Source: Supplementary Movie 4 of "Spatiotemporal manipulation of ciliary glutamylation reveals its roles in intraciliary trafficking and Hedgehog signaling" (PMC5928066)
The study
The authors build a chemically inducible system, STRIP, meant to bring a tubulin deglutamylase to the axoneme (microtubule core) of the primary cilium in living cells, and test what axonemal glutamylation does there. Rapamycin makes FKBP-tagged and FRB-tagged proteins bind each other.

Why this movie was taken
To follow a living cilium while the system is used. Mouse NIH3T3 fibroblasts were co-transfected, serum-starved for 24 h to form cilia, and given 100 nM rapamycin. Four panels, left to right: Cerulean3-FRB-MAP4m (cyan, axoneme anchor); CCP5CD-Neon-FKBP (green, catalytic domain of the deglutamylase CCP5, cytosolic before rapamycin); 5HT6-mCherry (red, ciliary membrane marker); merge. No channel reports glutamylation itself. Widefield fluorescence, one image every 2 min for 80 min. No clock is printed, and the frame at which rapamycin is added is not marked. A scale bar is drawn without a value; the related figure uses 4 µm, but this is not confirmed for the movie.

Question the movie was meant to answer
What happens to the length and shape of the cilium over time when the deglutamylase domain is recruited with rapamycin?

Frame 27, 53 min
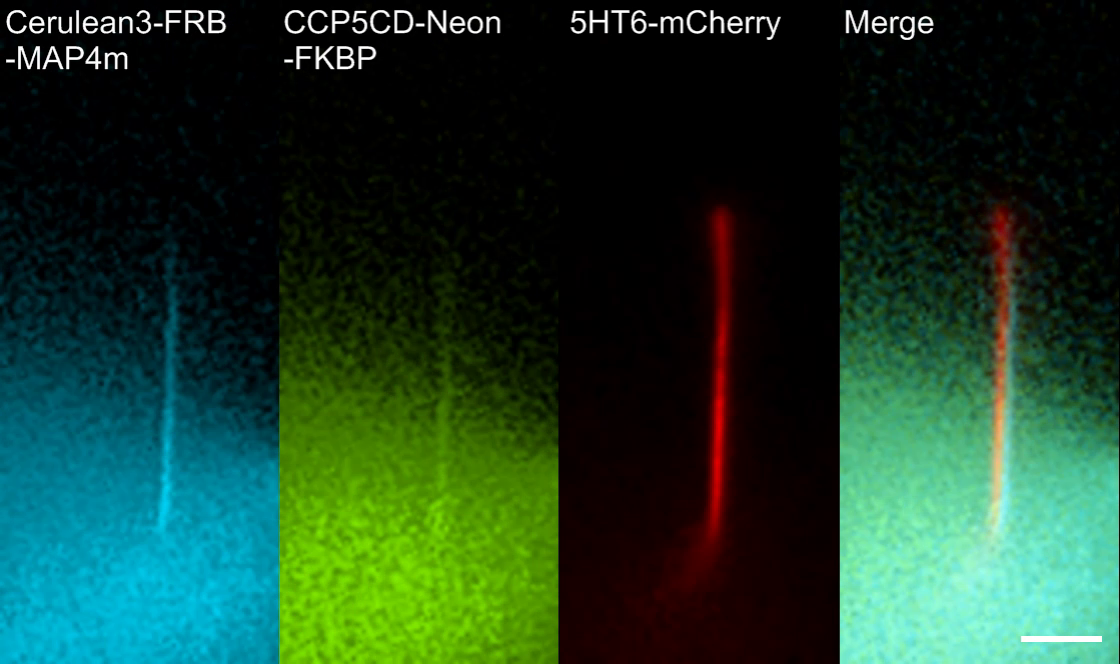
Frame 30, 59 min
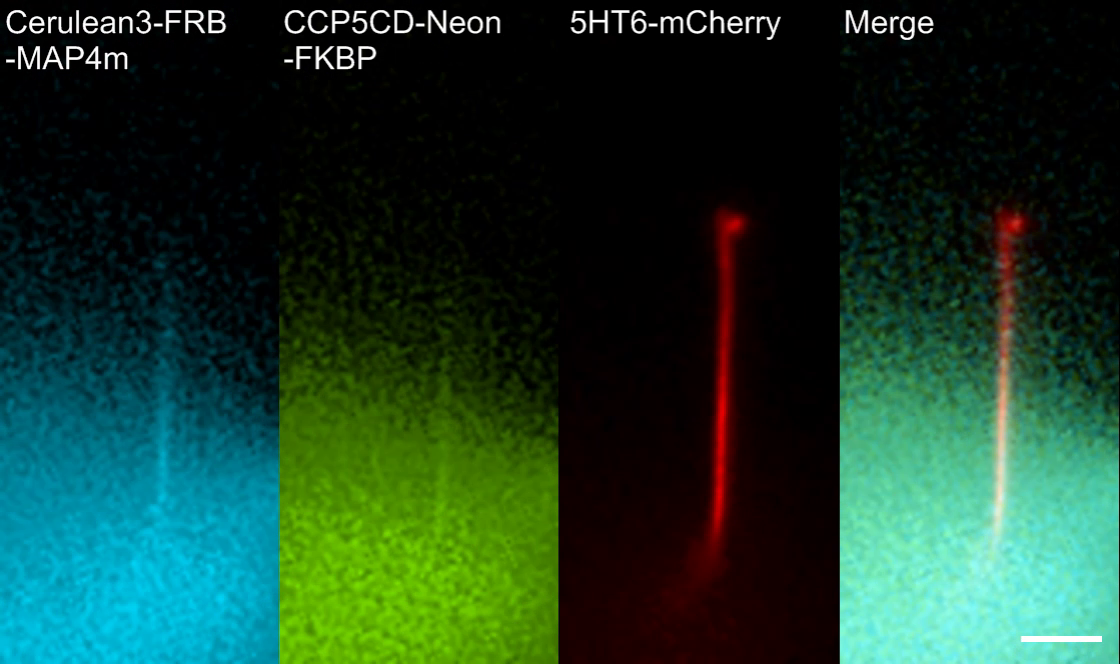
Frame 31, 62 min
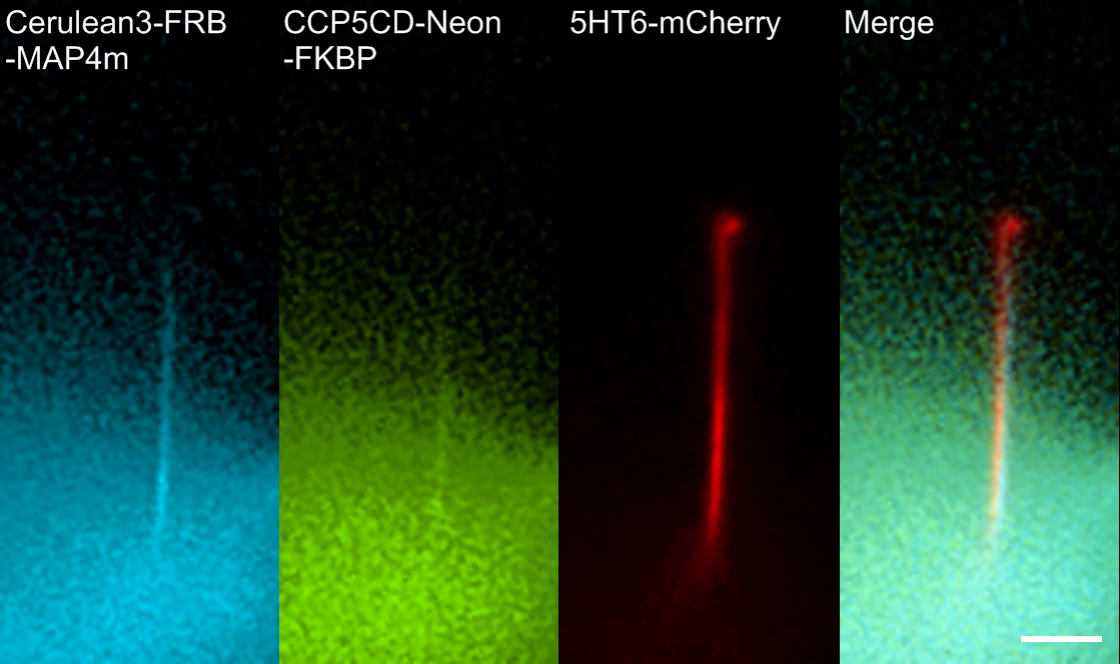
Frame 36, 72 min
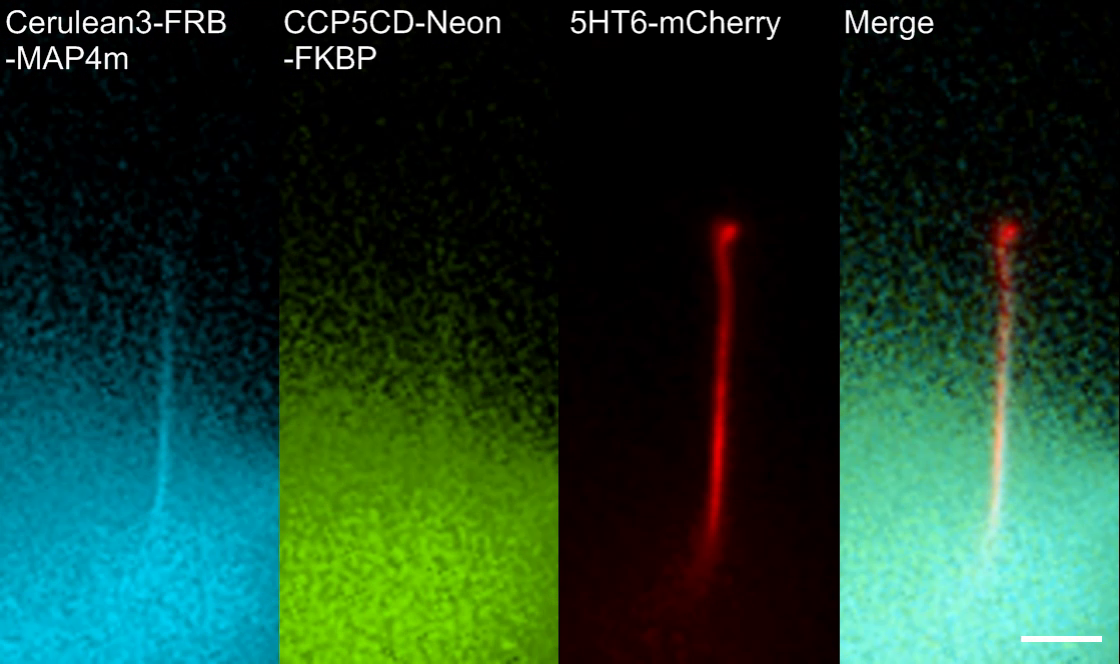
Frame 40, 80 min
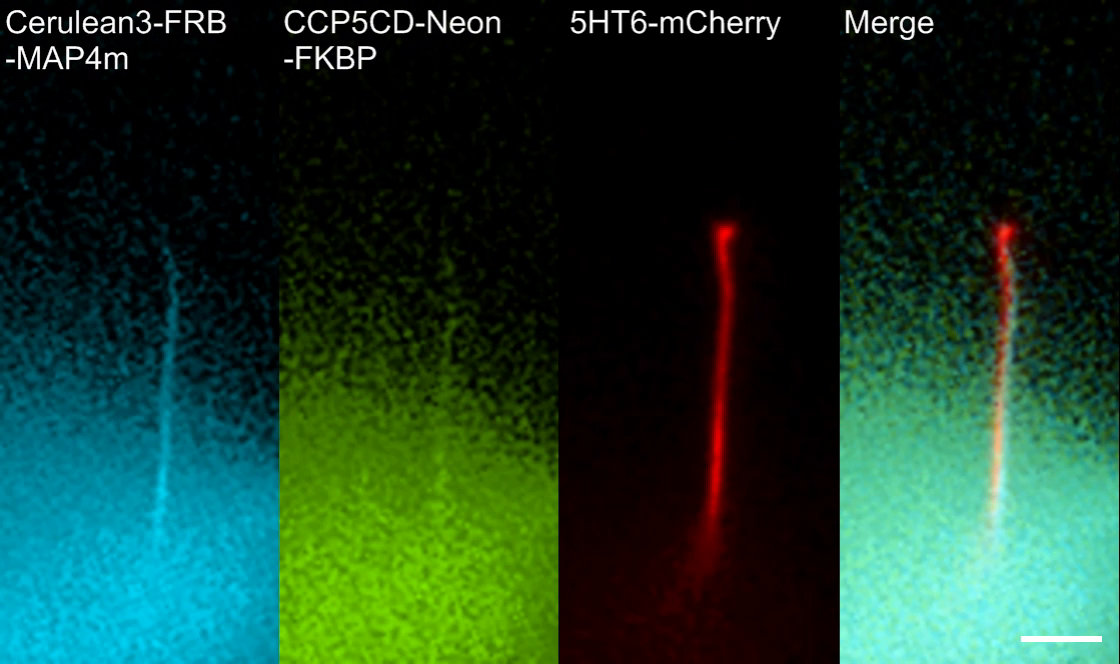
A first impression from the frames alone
The tip first pulls in, then gathers into a lasting receptor-rich knob that stays attached. Frames: the 5HT6-labelled tip steps toward the cell between 51 and 53 min and stays blunt with no side knob at 55 min. By 57 min a bright knob sits on one side, and it persists to 80 min. The knob therefore appears after the step in length, at about the same tip height, and no fragment leaves. Earlier notes found no fall in summed 5HT6 signal. Inference: this order fits a distal end that collapses or folds and then swings into view or compacts. It fits less well with a vesicle growing on a tip of unchanged length and being released. Known: cilia can shed membrane from their tips, and glutamylation can tune motor traffic, so stalled retrieval of receptors is another candidate. The knob appears about 45 min after enzyme is first detected, so if it depends on the enzyme it is a slow response. One cilium cannot show that dependence.

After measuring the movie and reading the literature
Cilium tip bunches into a bright attached knob
In one living cell, the outer end of its antenna-like primary cilium drew back slightly and gathered into a bright membrane knob that stayed attached for over 20 minutes, after a similar knob had appeared and vanished 20 minutes earlier.

What cannot be tested: there is no z-stack, no dead-enzyme cilium with a membrane marker, and one frame per 2 min. Everything below is one cilium with two knob episodes.

The tip event is real. The 5HT6 tip stands at rows 192-196 in frames 25-26 and at 208 in frames 27-28; a one-sided knob appears in frame 29 at row 210 and is present in 12 of 12 remaining frames. Its peak relative to the shaft jumps from 1.0-1.2 to 1.7-2.2. Focus does not make it: frames 28 and 29 are equally sharp, and blurred knob frames keep their knob. The size of the step is softer. Focus-matched registration leaves the base in place, but a mixed-focus template suggested a shift of 7-12 px.

The first reader missed a precedent. In frame 19 (37 min), at maximum length, an equally bright knob appears on the same side. In frame 20 it is gone and the tip is 10-11 px shorter. So retraction came before the knob in only 1 of 2 episodes, and the state can reverse.

Distal 5HT6 changes little across the second episode (267, 254, 258 k above row 300 in frames 25, 27, 29), though a tighter window shows a 6-13% fall and a 9% gain at knob onset, and the signal dipped 11% after frame 19 before recovering. No detached spot is found, while planted compact spots of a quarter of the knob's brightness are. The distal shaft kinks, and by frame 40 the axoneme label bends too. The axoneme label shows no retraction larger than its error. A membrane-rich end that folds or bunches fits best, by inference. A retained bud or a bend toward the lens remains open; slow receptor loading fits worst.

Enzyme dependence is untested. The only other opened movie with 5HT6, Movie 2, is short and dim, with no knob.

The paper says morphology does not change, yet its Fig. 2d prints the knob at 50 and 70 min without comment. Fig. 2e shows individual length fluctuations around a flat mean. The length conclusion stands. Swollen tips with shortening are published in the same cells with the same marker, with decapitation cited in about 20% of cells without added serum, and tip foci are known elsewhere. What is left is modest: one reversible, then retained, knob. Fast z-stacks with active and dead CCP5CD would decide.

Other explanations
1. Nascent ectosome or arrested decapitation bud, about 25%. For: same cells and marker form tip swellings and vesicles (PMC8789910). Against: no detached spot in 40 frames, first knob reverses, step precedes the second knob. A retained bud looks much like the best reading.
2. Distal end turned toward the optical axis, so an end-on segment looks bright, about 19%. For: focus along the cilium changes throughout and the distal end is sharper late; a kink is visible; summed signal nearly conserved. Against: 12 of 12 late frames show it across focus changes, and frames 28/29 are equally sharp. Needs z-stacks.
3. Receptor accumulation from stalled retrograde transport, about 5%. For: 4-9% signal gain at onset. Against: onset within one interval, reversal at frame 19; paper reports anterograde IFT preferentially hampered.
4. Pure focus, bleaching, saturation or splice artefact, about 1%.
Enzyme dependence is separate and untested; light exposure, long 5HT6-driven cilia and spontaneous events fit the timing as well.

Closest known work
Nearest: PMC8789910 (opened): NIH3T3, 5HT6-mCherry, 24 h starvation, rapamycin recruitment. Tip swellings, vesicles and shortening after PIP2 synthesis, much rarer with kinase-dead enzyme; cites decapitation in about 20% of cells without added serum. Same: cell, marker, site, swelling, shortening. New here: only that a knob came and went once and then stayed without detected release, in 1 cilium with a different enzyme.
PMC11724091 (opened): GPR161 or ARL13B foci of about 0.5 um at ciliary tips, enlarged tips to a lesser extent in wild type, more without the BBSome. Differs: cells, genotype.
PMC6219037 (opened): glioma cilia extend, retract, have enlarged tips and shed them. Differs: Arl13b overexpression, release.
PMC3555858 (opened): primary cilia deflect smoothly, rigidly or in a hinged or kinked pattern under flow; no knob.
PMC6699714 (opened): whole-cilium shedding; differs.
PMC7970040 (opened): glutamylation review; altered EV release in C. elegans glutamylation mutants, no acute tip knob in passages read.

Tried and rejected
Focus as sole cause: width-matched frames and blur reject it. Drift as sole cause of the step: focus-matched base registration is against it, a mixed-focus template is for it. Saturation: red maximum is 244 or less in frames 27-38 and knob peak 217 or less; frames 39-40 approach 255. Release: spot search with planted controls finds none; a fragment that left the plane within 2 min is not excluded. Axoneme retraction: not shown, and shifts under about 10 px not excluded. Cytosol-based drift per frame was too noisy, and the automatic 'base' column in a check failed; neither was used.

